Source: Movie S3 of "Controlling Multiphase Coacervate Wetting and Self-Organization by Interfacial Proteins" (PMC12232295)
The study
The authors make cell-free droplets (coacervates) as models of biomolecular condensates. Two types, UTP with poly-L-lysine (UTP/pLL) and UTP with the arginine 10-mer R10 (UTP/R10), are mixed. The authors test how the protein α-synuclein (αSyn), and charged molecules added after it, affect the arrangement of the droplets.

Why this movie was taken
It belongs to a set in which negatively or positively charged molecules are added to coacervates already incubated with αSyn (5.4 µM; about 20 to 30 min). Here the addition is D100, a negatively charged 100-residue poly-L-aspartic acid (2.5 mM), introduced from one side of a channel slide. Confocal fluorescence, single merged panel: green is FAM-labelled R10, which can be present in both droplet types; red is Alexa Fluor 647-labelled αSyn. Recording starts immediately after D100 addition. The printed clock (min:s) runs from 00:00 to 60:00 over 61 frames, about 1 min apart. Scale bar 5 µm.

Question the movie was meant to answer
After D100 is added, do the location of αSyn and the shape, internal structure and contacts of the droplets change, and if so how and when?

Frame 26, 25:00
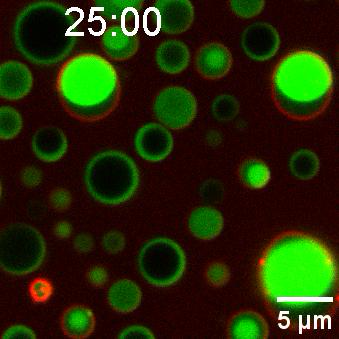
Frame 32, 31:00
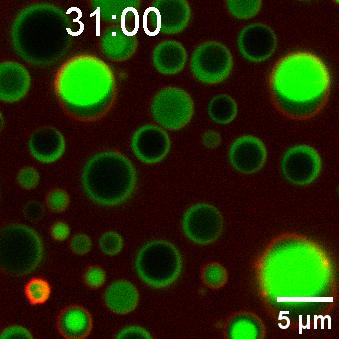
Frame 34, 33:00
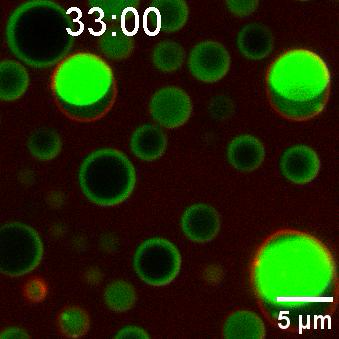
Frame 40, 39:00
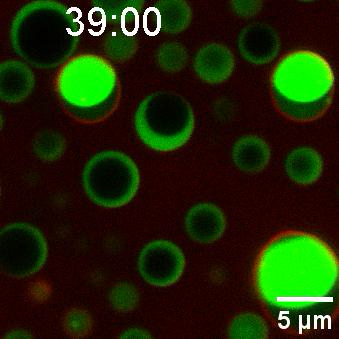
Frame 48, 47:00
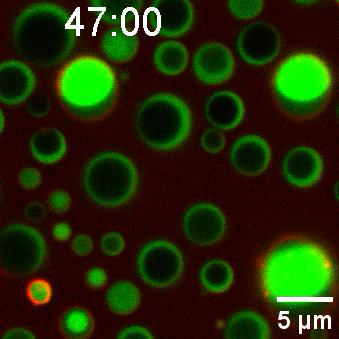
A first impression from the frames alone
Filled droplets turn into hollow shells one at a time, in a switch that may spread by contact. Seen: individual droplets stay filled for many minutes, then within about one to two minutes are wider shells, while neighbours look unchanged. In the first case a faint hollow neighbour touching the droplet is gone when the droplet turns hollow. Inference: the hollow state may spread by fusion with an existing shell rather than arise by gradual D100 uptake in each droplet. A bath-wide chemical change alone should convert droplets of similar size more synchronously.

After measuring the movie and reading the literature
Coated droplets turn inside out one by one
In one movie, four of six small protein-coated droplets that had kept a bright core for 27 to 46 minutes after a negatively charged polymer was added turned, at four different minutes, into a dark core inside a bright ring and lost much of their coat in that same one-minute step; merging with a hollow neighbour was seen in only two of the eight late switches counted.

Two tests this claim needs cannot be run: fast z-stacks and labelled D100. There is one D100 field and no replicate, and trigger and composition are therefore inferred.

What is seen. Most free droplets became dark-cored rings early. From frame 25 to 47, eight further switches occur in seven droplets, in eight different frame pairs. The core-to-peak ratio falls, for example, from 0.82 to 0.21 (27>28) and 0.84 to 0.24 (46>47). Focus can fake this: a stable shell reads 0.08 or 0.82 depending on plane. Three of the seven droplets (E1, E2, F) had shown dim centres earlier, so section geometry may contribute there.

The firmer group is the small αSyn-rimmed droplets, which were nested rather than filled: an R10-bright core in a dim layer. Four of six inverted, after 27 to 46 minutes; two of six and all three large bodies did not. In the switch minute red excess fell to 0.25, 0.30, 0.44 and 0.52 of its value, while rimmed droplets not yet switched stayed at 0.76 to 1.37. The 0.52 case coincides with a focus change.

What goes against a simple story. The two unswitched small droplets lost 60 to 70% of their red excess without a dark core. One droplet lost αSyn and R10 brightness before it inverted. Another lost its dark core for several frames before a second switch. So coat loss is not sufficient for inversion, and a coat barrier is unproven.

Contact spread is supported in two of eight events: a faint hollow neighbour vanishes as E1 widens from 2.99 to 3.69 µm, and F and E2 visibly merge. Four more show growth or displacement without an identified shell partner. Two (E3, E7 at 32>33) show neither; a search that recovers E1's neighbour finds none for them, though a partner in another plane cannot be excluded and E7's search area is cut. One shell apparently touched a droplet for twelve frames before merging.

The source paper already reports the phase inversion and αSyn loss but shows only start and end (related additions). Other papers opened describe shell formation or nested reorganisation without individual switching in the passages read. Left as new is modest: staggered, one-minute inversion of individual droplets here, with fusion one route and not shown to be necessary.

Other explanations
1. Contact spread as the general rule. For: 2 of 8 with visible partner, up to 4 more with growth or displacement. Against: 2 of 8 with neither; shell E2 sat apparently touching F from frame 26 to 37 before merging, in one plane. About 30%. Needed test (z-stack at 1-5 s) cannot be run here.
2. Section or focus artefact. Real for small droplets, and likely contributes to E1, E2 and F, which had shown dim centres before. Against for E3, E4, E7: a bright R10 core is replaced by a dimmer ring, αSyn drops relative to same-frame controls. E5 is small and blurred but was filled at the low plane. About 10% for those four; 40% as a contributor to E1, E2, F.
3. Gradual D100 uptake crossing a threshold per droplet. Fits E3 and E7 (32>33), and E4's earlier decline of αSyn and R10. It answers the first reader's argument that staggering excludes bath chemistry. About 60% as a route. Untested: D100 is unlabelled.
4. αSyn coat as a barrier to D100. For: rimmed droplets stay uninverted long. Against: G75 and r37 lost 60-70% of red excess without a dark core, E4 lost αSyn before inverting. About 15%.
5. Water-filled vacuole rather than a D100/pLL core: not separable in green; E7's core disappearing again is compatible with it, or with focus or core movement. About 15%.

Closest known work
Nearest: PMC12232295 (source, opened). Same: R10 moves from core to shell after D100, αSyn leaves. Left as new: the staggered one-minute switching of individual droplets and the mix of fusion and no-visible-partner cases.
PMC9828839 (opened, passages): fuel-driven multiphase droplets, core change through vacuole formation; no αSyn, no fusion-triggered inversion in the passages read.
PMC12462745 (opened, passages): pH-driven reorganisation to nested coacervates over about an hour at unchanged overall size; gradual, no interfacial protein.
PMC13182209 (opened, passages): a polyanion (PTA) turns the host phase into a shell within minutes, guests preserved; not stated droplet by droplet.
PMC8894376 (abstract only, a check, not opened): RNA gives hollow αSyn-prion condensates.

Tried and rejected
- Coupling of αSyn loss to inversion as a rule: rejected after a check (G75 and r37 lose coat without inverting; E4 loses some first).
- Green-only diameter for rimmed droplets: follows the bright core, inventing growth (E7 2.30>3.66); replaced by red edge before versus green edge after, which is itself cross-channel.
- Volume balance as a fusion test: the visible F+E2 fusion (3.56 and 3.08>5.22 µm) does not balance in one plane across a focus shift, so implied partner sizes are not used.
- Core ratio alone: stable shells cross it with focus.
- Fixed-window tracking of E2 and E4 after merging or moving: contaminated, ignored.
- E7 is cut by the frame edge; fit residual 1.11 at frame 33.
- Not runnable: z-stack, labelled D100, a second D100 movie.

